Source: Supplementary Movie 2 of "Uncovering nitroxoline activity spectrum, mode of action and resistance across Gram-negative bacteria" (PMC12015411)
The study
The authors test the antibiotic nitroxoline, a quinoline that binds metals, on many Gram-negative bacteria, and study how it acts and how resistance arises.

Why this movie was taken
It is the no-drug control for a time-lapse of Acinetobacter baumannii exposed to 8 µg/ml nitroxoline (4x MIC). Here the bacteria (probably strain ATCC 19606T, named in the matching figure but not in the movie caption) lie on a 1% agarose pad with cation-adjusted Mueller-Hinton medium and no nitroxoline, between slide and coverslip. Single panel, phase contrast, 60x oil objective, no fluorescent marker; cells look dark on a grey background with a bright halo. Imaged at room temperature, one frame every 15 min. The printed clock runs from 00:00 to 12:00, read as hours:minutes (the methods say 10 h). Scale bar 5 µm.

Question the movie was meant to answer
Without the drug, what happens to the number, shape, arrangement and phase-contrast appearance of the cells over time, as a baseline for the treated movie?

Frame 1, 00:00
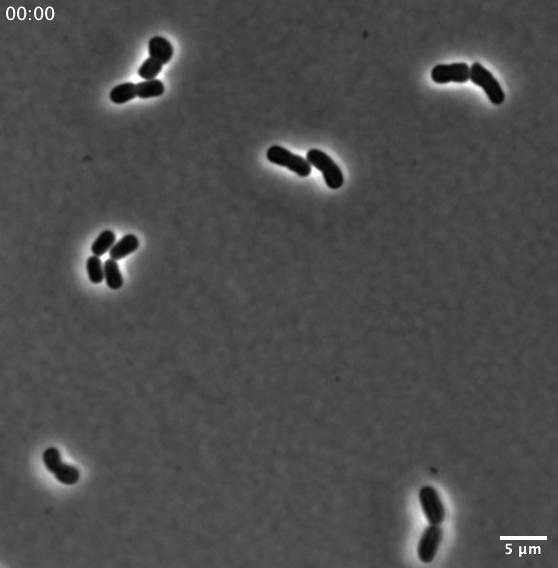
Acinetobacter baumannii is a short Gram-negative rod without flagella that multiplies by binary fission. Each cell lengthens by inserting new peptidoglycan into its wall while the outer membrane expands with it. In bacteria generally, an FtsZ ring then organises a septum at midcell, and the daughters can stay touching at their new poles. All this requires metal-dependent enzymes and an intact envelope, which a metal-binding drug such as nitroxoline could disturb. Here there is no drug, so the pad tests what growth on rich medium alone does to cell number, shape and density.

The population starts sparse and probably already in active growth: about 15 cells sit in six separate groups, mostly end-to-end pairs that look like recent sisters. Several cells are caught in the division cycle, with a waist at midcell in one member of the central pair and a deep, bent constriction in the lone cell at lower left. The tight foursome of shorter rods, about 3 µm long, is probably the product of two successive divisions, though cells could also have been deposited together. Every cell is uniformly phase-dark, indicating dense cytoplasm and no obvious lysis; a single frame cannot show growth rate or prove viability.

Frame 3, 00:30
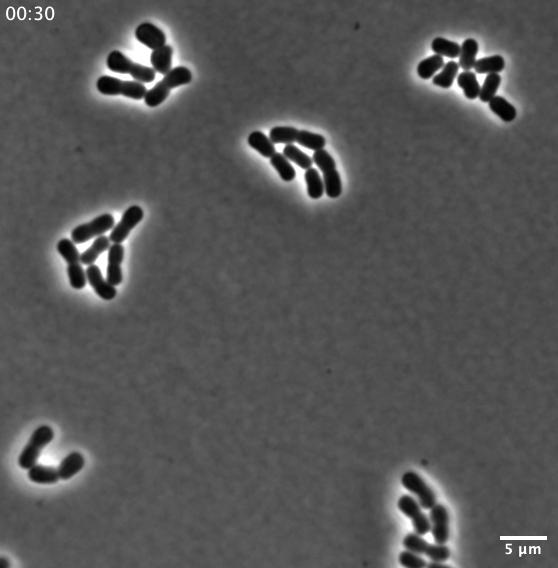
The bacteria are in full exponential growth with no apparent lag, which confirms that the opening waists were active septa. The lone constricted cell split into a bent pair by 00:15, and one daughter has divided again, giving three cells. The upper-right pair became about four cells, then eight rods only about 3 µm long. Those parents were long and close to division, so part of this jump is partitioning of existing mass. The foursome began short, so its cells lengthened most before dividing: it has reached only about six or seven bodies, and nearly all of them are pinched at midcell.

Mass tells a steadier story than number. The projected cell area of each group has roughly doubled in the 30 min, by about 1.8 to 2.1 times, fast for room temperature, so the pad may be warmer than stated or the clock inexact.

Daughters pivot at their joined poles and slide alongside one another, folding chains into flat clusters. Elongation against neighbours and pad friction, with lingering pole adhesion, probably drives this. Cells remain dark, with no visible lysis.

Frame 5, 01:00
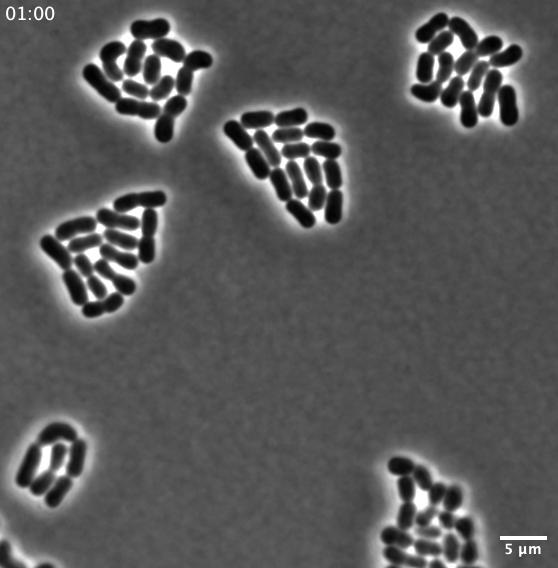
The bacteria complete roughly one more division cycle in 30 min, with close relatives still nearly in step. The central colony shows the order best: its eight cells mainly lengthen and deepen their waists until 00:45, then split into about 16 by 01:00. The lower-left family goes from three cells to six. Elsewhere, new waists in some rods show that the next round is already starting, so synchrony is only partial. A doubling near 30 min resembles A. baumannii at 37 °C in rich broth, which strengthens my doubt about temperature or clock.

Each colony remains a single layer, so new mass pushes outward. In the central colony daughters line up in ranks, whereas the upper-left colony curls around gaps; different hinge angles after division, plus pole adhesion and pad friction, probably set these patterns. Enclosed cells look thinner and paler, but neighbouring halos overlap there, and they still divide, so this is not evidence of starvation or leakage. No lysis is visible.

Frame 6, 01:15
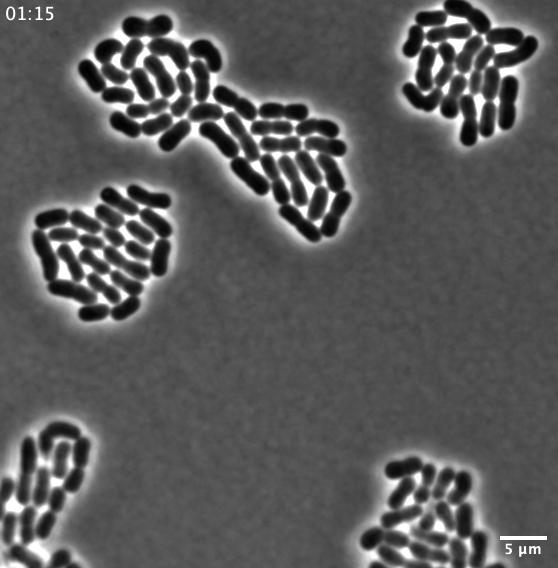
Unchecked growth is now turning separate microcolonies into a shared population. The upper-left and central colonies, about 4 to 5 µm apart at 01:00, now touch through a bridge of rods. Elongation plus swinging of jointed chains probably closed the gap; twitching by type IV pili, known in this species, cannot be excluded at this frame interval. The lower-left family has likewise met the colony growing in from the edge.

The cell-cycle phases are now drifting apart between colonies. The central colony still has about 16 cells, but they have lengthened from roughly 3.5 to 4.5 µm and many have fresh waists, so it is mainly adding mass before its next division. The left-hand colony has meanwhile gone from about 16 cells to just over 20. Its pole-joined chains have folded inward and its rods have aligned, packing a triangle into a rounder patch. Cells at the new contacts stay dark and rod-shaped, so touching neighbours causes no visible damage or growth arrest.

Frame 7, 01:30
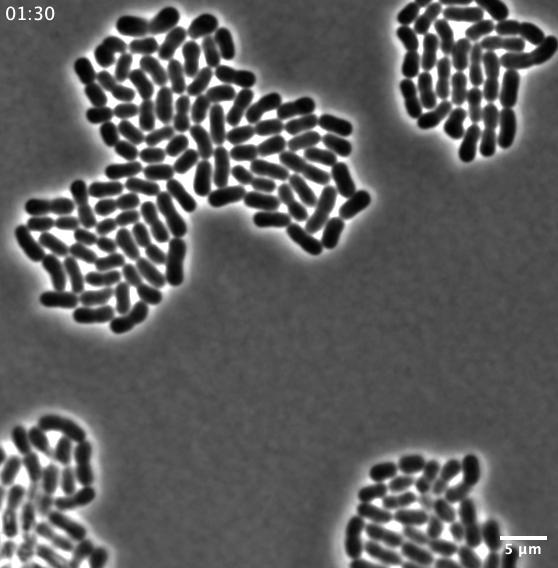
The three neighbouring colonies have fused into one sheet: the left-hand colony, about 4 µm from the others at 01:15, now meets them along a seam of side-by-side rods. The narrow bridge between the upper-left and central colonies has also become a broad band several cells wide. Division both inside and at the margins seems to drive this. These three colonies together rise from roughly 60 cells to roughly 100, and many of the central colony's long, waisted rods have now split. That is partly delayed partitioning of mass, so the jump overstates growth.

Rods at the seams line up in small patches with different orientations, probably because confined stiff cells pack best in parallel while each family keeps its own direction.

In the lower-left colony, some interior cells now look pale and blurred across one another. This may be the first buckling into a second layer, although lysis is not excluded there; elsewhere the cells remain dark and intact.

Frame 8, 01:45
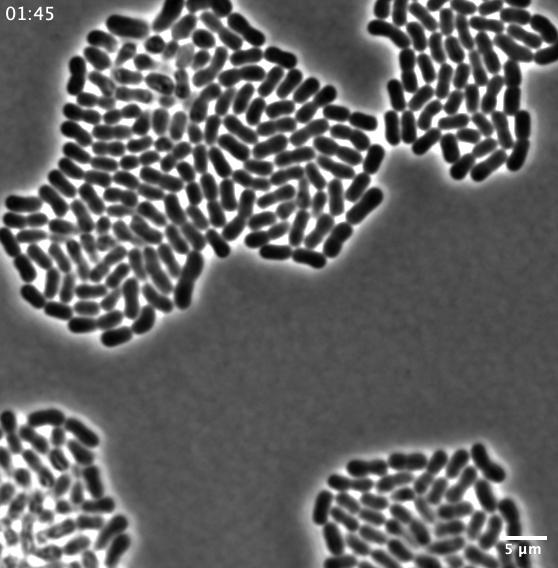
The colonies are now escaping from a single layer: cells deep inside the upper-left colony, uniformly dark at 01:30, include short round profiles and pale, mottled rods, some with patches of other cells showing through. Growth pressure is probably tipping enclosed rods on end and squeezing daughters above or below neighbours, as in *E. coli* and *Vibrio cholerae* colonies, where compression overcomes surface adhesion. The left-hand colony shows a small patch of the same, while most of the lower-left colony's visible interior is now affected. This spread, with many outlines still intact, favours the buckling reading over lysis; paleness here mainly reflects overlap and lost focus, though individual deaths could hide within it.

Sideways expansion continues too. The fused sheet rises from roughly 100 to perhaps 160 cells, and rods lying side by side have filled much of the notch between its two left-hand families. Its tip has almost met the upper-right colony, previously about 5 µm away. Margin cells, free to push outward, remain flat and dark.

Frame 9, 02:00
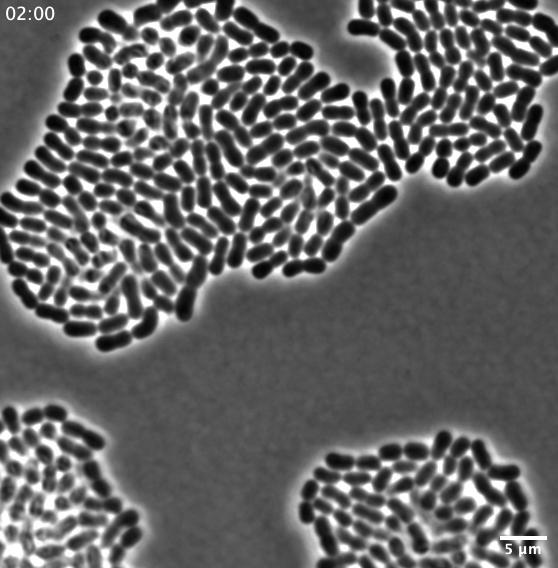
The bacteria are still growing and dividing, but elongation is now clearly slowing. Two flat rods on the central colony's free margin, which cannot hide growth in a second layer, lengthen by only about 15 to 20% in these 15 min. They managed 20 to 30% in the previous 15 min, and a 30 min doubling would give about 40%. Cells facing open agar are therefore already limited, while division continues: many margin cells are short, freshly divided pairs, and waists elsewhere show further septa under way.

Growth pressure is still tipping enclosed cells out of the layer. The central and lower-right colonies, flat or nearly so at 01:45, each develop a small interior patch of pale, overlapping cells, and the patches in the upper-left and left-hand families have spread to more neighbours, with round, probably tilted cells among them. Buckling thus recurs independently in each enclosed interior, as expected if compression drives it. It also hides some new mass: in *E. coli* colonies under agarose, visible area grows more slowly once cells invade the third dimension (PMC4208374). Intact outlines still argue against widespread lysis.

The sheet has also joined the upper-right colony through a stack of parallel rods.

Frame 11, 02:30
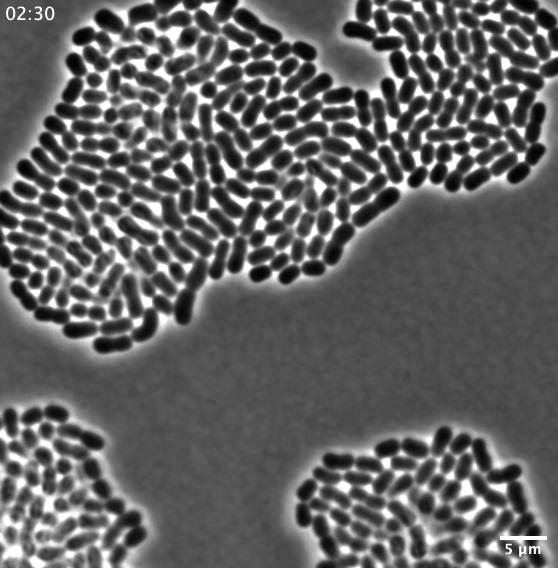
Growth has slowed further, almost to a stop, across the whole population, while divisions already under way still finish. Most rods can be matched one to one between 02:00 and 02:30 with almost the same length and position: margin rods that had been lengthening by 15% or more per 15 min add only about 3 to 4% by 02:15, and the free edges barely move. Constricted margin cells in the central, upper-right and lower-right colonies do split, mostly by 02:15, leaving shorter daughters that scarcely lengthen. Septation is thus outlasting elongation, a reductive pattern familiar from bacteria entering stationary phase. The long waisted rod on the central colony's margin stays joined, so not every division completes.

Cells facing open agar slow too, so crowding alone cannot explain it. *A. baumannii* is a strict aerobe, so oxygen depletion under the coverslip is my leading guess; cooling, nutrient limits or light stress remain possible.

The overlapping patches hardly spread, as expected if growth pressure has dropped. Cells remain dark, without visible lysis.

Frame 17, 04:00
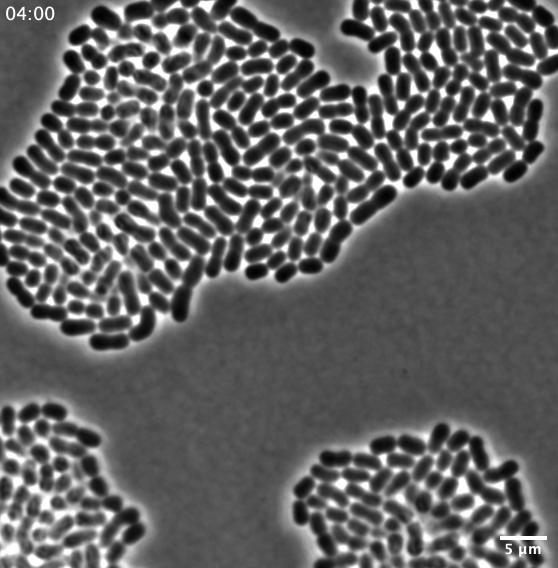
The population is now in near-complete growth arrest: over 90 min, enough earlier for about three doublings, almost every rod keeps its length, neighbours and position within its colony, and no free edge advances. Only slight pivoting or tilting remains, as in one rod beside the notch near the upper-right colony.

Septation has stalled too. The long waisted rod on the central colony's margin is still joined, as are many constricted cells inside the sheet. This weakens my comparison with orderly reductive division, in which cells would tend to finish their septa. Constriction needs peptidoglycan precursors and energy, so a field-wide energy shortage, probably from oxygen depletion, fits better; cooling or light damage is not excluded.

The pale, overlapping cells keep their outlines instead of fading into ghosts, which supports buckling over lysis. Rods stay dark and intact, so arrest itself does not cause visible envelope failure, though their viability is unknown.

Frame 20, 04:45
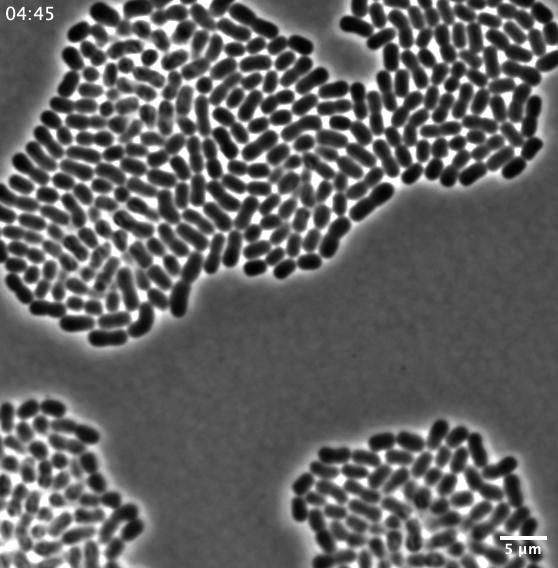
The population stays arrested, but some cells now begin to change state. No rod divides and no free edge advances beyond a small shift shared by the whole field; most lengths and waists are unchanged. The block seems stable rather than a brief pause, with no sign of cells adapting and resuming growth.

From 04:15 scattered rods darken one by one while their neighbours do not. The most obvious lies inside the central colony, where its midcell waist also looks sharper; another is a small cell at the seam with the upper-right colony. By 04:45 about a dozen of roughly 340 cells that can be followed are clearly darker than at 04:00. Because the change is patchy rather than field-wide, focus drift is a poor explanation; a tilt could mimic it in one cell, but the more likely process is a denser cytoplasm as cells lose water or volume. The long waisted rod on the central colony's margin hints at this, shortening slightly from about 5.8 to 5.6 µm while still joined.

Pale, overlapping cells keep their outlines, and no rod bursts.

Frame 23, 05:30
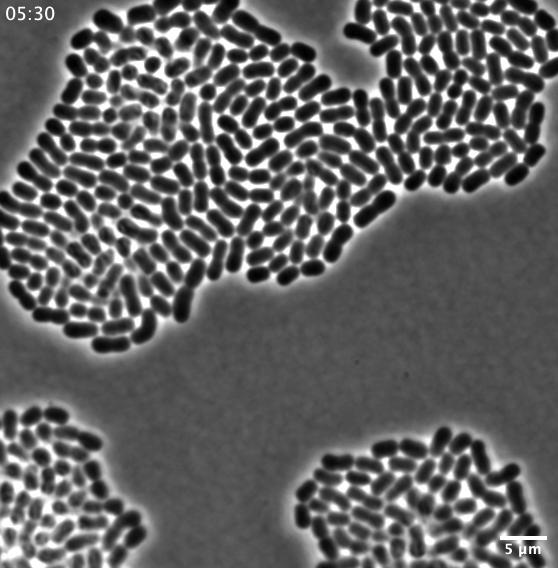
The bacteria remain arrested, with no division and no advancing edge, but the darkening is spreading cell by cell. By 05:30 about one in ten of the cells I can follow is clearly darker than at 04:00, nearly three times as many as at 04:45, and the change appears in all the larger colonies. The dark rod inside the central colony now stands out less because others have joined it, and it is still one waisted cell.

Some of the longer rods are also getting shorter. The long waisted rod on the central colony's margin falls from about 5.6 to 5.3 µm without its halves separating, and another margin rod nearby shortens slightly. Darkening together with shortening points to cells losing volume and concentrating their contents, perhaps as turgor falls in energy-starved cells. Gradual drying of the pad could contribute, although it should affect neighbours together, and the spacing between separate colonies has not shrunk. Contrast also sharpens slightly across the field, so part of the darkening may be focus.

Pale cells in the crowded interiors keep their outlines and no rod turns into a ghost. Phase contrast cannot tell dormant cells from dead ones.

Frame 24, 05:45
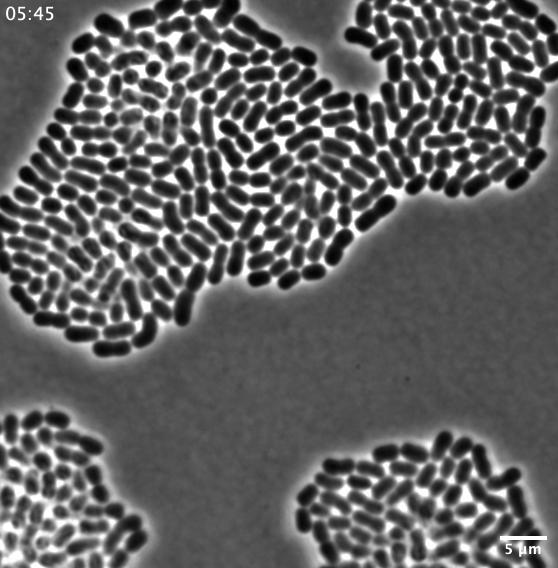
The bacteria remain arrested, and the slow darkening continues: within these 15 min it reaches about one in eight of the cells I can follow. Shape changes this quickly are near the limit of detection, but the long waisted rod on the central colony's margin loses about another 0.1 µm and is still joined. Neighbours keep their places, and all the colonies shift together by about 0.4 µm, which is stage or pad drift rather than cell movement.

The mottled, overlapping cells in the upper-left interior keep the same outlines and internal pattern, so they are neither bursting nor still being squeezed out of the layer.

Margin cells beside open agar do not crawl or pivot either. Any type IV pilus twitching is therefore undetectable now, though pili need ATP to retract, so this says little about the early merging of colonies.

For the control, this means cell number is a useful growth baseline only for roughly the first two hours. After that, undrugged cells stop dividing and begin to change in density and length without any antibiotic.

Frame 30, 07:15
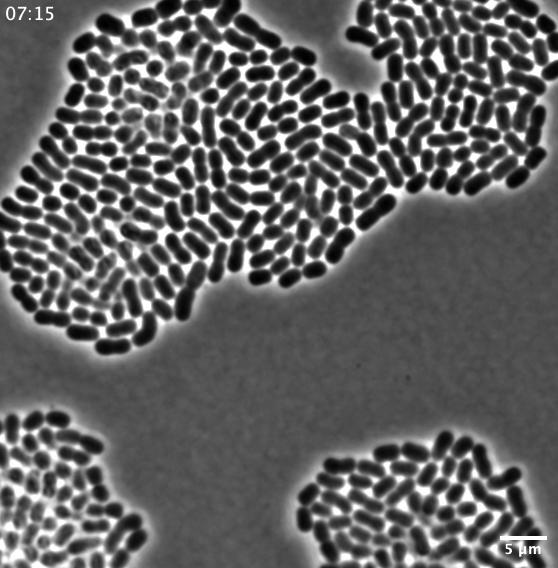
Arrested cells are now losing volume across the sheet: about a third of those I can follow are clearly darker than at 04:00, up from one in eight at 05:45, and bright gaps have opened between rods that were packed tightly. Shortening is clearest in long rods. The long waisted rod on the central colony's margin reached about 5.0 to 5.1 µm by 06:00, from 5.8 µm at 04:00, and then stopped shrinking, still joined; a neighbour nearer the left-hand colony fell from 3.9 to 3.3 µm. The sheet as a whole draws in by only about 1%, so most cells shrink in place rather than moving together.

A fall in turgor is the likeliest cause. In *E. coli*, removing turgor by osmotic shock relaxes the wall by about 10% in length (PMC8418109). The staggered timing between neighbours favours failing energy supply or membranes over simple drying of the pad, which is not excluded.

As pressure on the central colony's small buckled patch eases, two or three of its pale, overlapping cells become dark, flat rods again. They were displaced, not lysed. By contrast, the small cell at the upper-right seam, unusually dark at 04:45, is now fading, which suggests it is losing contents. No cell bursts.

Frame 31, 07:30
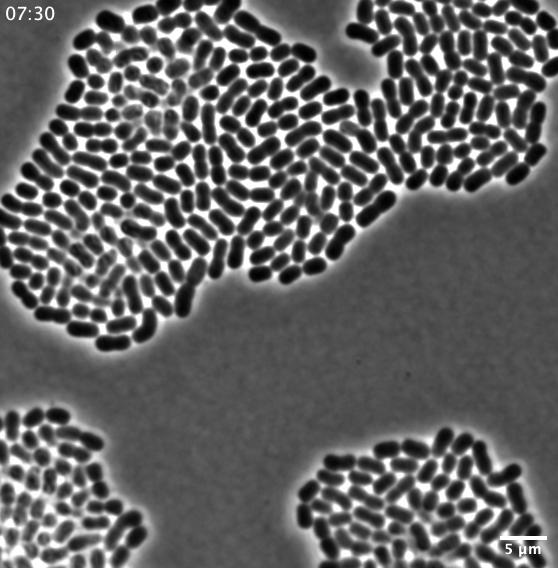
The bacteria remain in growth arrest, and in these 15 min almost nothing changes. Rods keep their neighbours and waists, the proportion of darkened cells holds at about a third, and the long waisted rod on the central colony's margin stays joined at about 5.1 µm. All the colonies, including those not touching each other, shift together by about 0.35 µm. That is stage or pad drift, not cell movement.

The loss of volume has therefore slowed in these rods, as expected if a cell relaxes to a limit once turgor falls rather than shrinking indefinitely. A rod inside the central colony that became very dark stays dark, unsplit and the same size, so a denser cytoplasm has led neither to division nor to a ghost.

The mottled upper-left interior keeps its overlapping arrangement, unlike part of the central colony's patch, which had begun to settle flat. The larger patch probably has too many cells for the space that shrinkage has freed.

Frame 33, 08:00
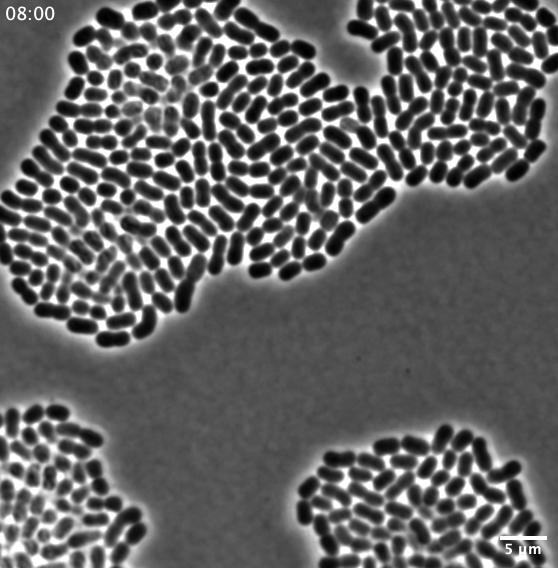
The bacteria remain arrested, with no resumption of elongation or division in these 30 min. Rods keep their neighbours and waists, and the separate colonies shift together by about 0.4 µm, which is drift. The darkening has nearly levelled off at just over a third of the cells I can follow. The long waisted rod on the central colony's margin is still joined and no longer shortening, although a margin rod in the lower-right colony is slowly getting shorter, so the colonies are not all at the same stage.

A second change is becoming clearer: cells going pale. At the seam with the upper-right colony, the small cell that was fading at 07:15 has become about as pale as empty agar, while the dark rod it touches is unchanged. It was one of the first cells to darken. The inward half of a bent, waisted pair, at the margin where the left-hand and central colonies meet, is also slightly greyer, and a few cells in the upper-left patch are paling, though overlap confuses those. Condensation followed by loss of contents is a plausible path to death, but outlines are intact and nothing here tests membrane integrity.

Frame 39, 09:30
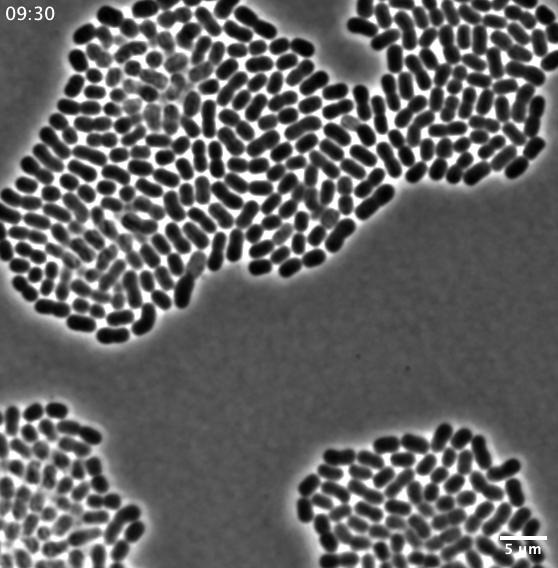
More cells are losing cytoplasmic density while the population stays arrested: of about 340 I can follow, roughly 20 are now clearly paler than at their own darkest, twice as many as at 08:00, and most of these had darkened first. The clearest is a bent, waisted pair at the margin where the left-hand and central colonies meet: its inward half, only slightly pale at 08:00, becomes grey and grainy by 09:30, while its outer half stays dark. The small cell at the upper-right seam stays pale, and a short rod and a broad, rounded cell just inside the central colony's lower margin also fade.

Slow leakage or degradation of contents in dying cells is probable, because the fading is progressive and neighbours stay dark. The outlines persist, so this is not bursting. The sharp contrast within the pair suggests that its septum already separates two cytoplasms, so some waisted cells that look unfinished may have closed without separating. The long waisted rod remains joined and dark.

Longer rods elsewhere keep shortening, notably on the lower-right colony's margin. There the buckled interior patch has largely settled into flat, dark rods, which confirms overlap rather than lysis and fits relief of crowding.

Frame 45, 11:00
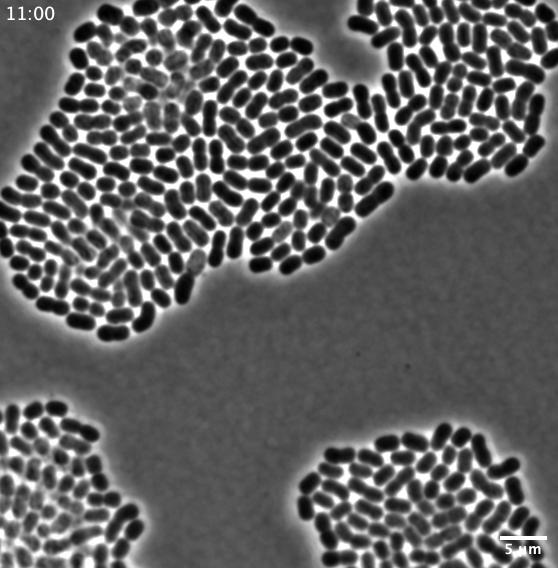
A dying cell now seems to be losing its rod shape as well as its contents. In the bent pair at the margin between the left-hand and central colonies, the inward half becomes shorter, broader and more oval by 11:00, still grey and grainy, and its outer sister stays dark and rod-shaped. Rods keep their form through a peptidoglycan wall, so rounding suggests that the wall is weakening, perhaps through autolysins that outlast cell-wall synthesis; a tilt could contribute. The persistent contrast between sisters supports a closed septum.

Fading is no longer rare. About 45 of the roughly 340 cells I can follow are now paler than at their own darkest, twice as many as at 09:30, though fewer than half of these are strongly pale and many just look mottled. They include a rod close beside the oval cell, others inside the central colony and a few in the upper-right colony. Dark margin cells do not change with them, so this is not a loss of focus. The scatter gives no sign of death spreading outward from one cell.

The long waisted rod stays joined and dark, and the colony edges do not advance.

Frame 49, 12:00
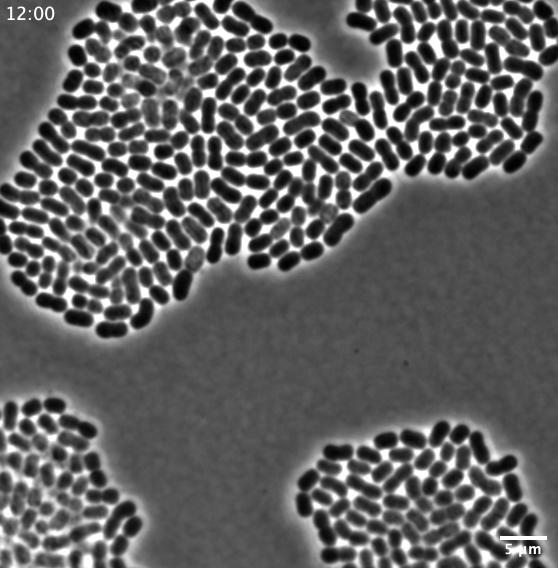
The population ends the movie still arrested, with no regrowth or division, but it is not static. Over this last hour fading still recruits cells, to nearly 60 of the roughly 340 I can follow, or about one in six; most are mottled rather than empty. Neighbours otherwise keep their places, and the separate colonies shift together by about 0.4 µm, which is drift. The long waisted rod on the central colony's margin is still joined and dark, at about 4.8 µm compared with 5.8 µm at 04:00.

The oval, grainy half of the bent pair neither rounds further nor bursts, and its dark sister keeps its rod shape. Its wall therefore seems weakened rather than dismantled. Other faded cells also persist as outlines, so the usual late fate here is a slow loss of density without bursting.

As a baseline, undrugged cells multiply for about two hours, then stay arrested for roughly ten. During that arrest about a third darken, longer rods shorten by around 14%, and a minority fade. Arrest, condensation or an occasional pale cell alone would thus not demonstrate a nitroxoline effect. What stopped growth, and whether these cells could regrow, remains untested.

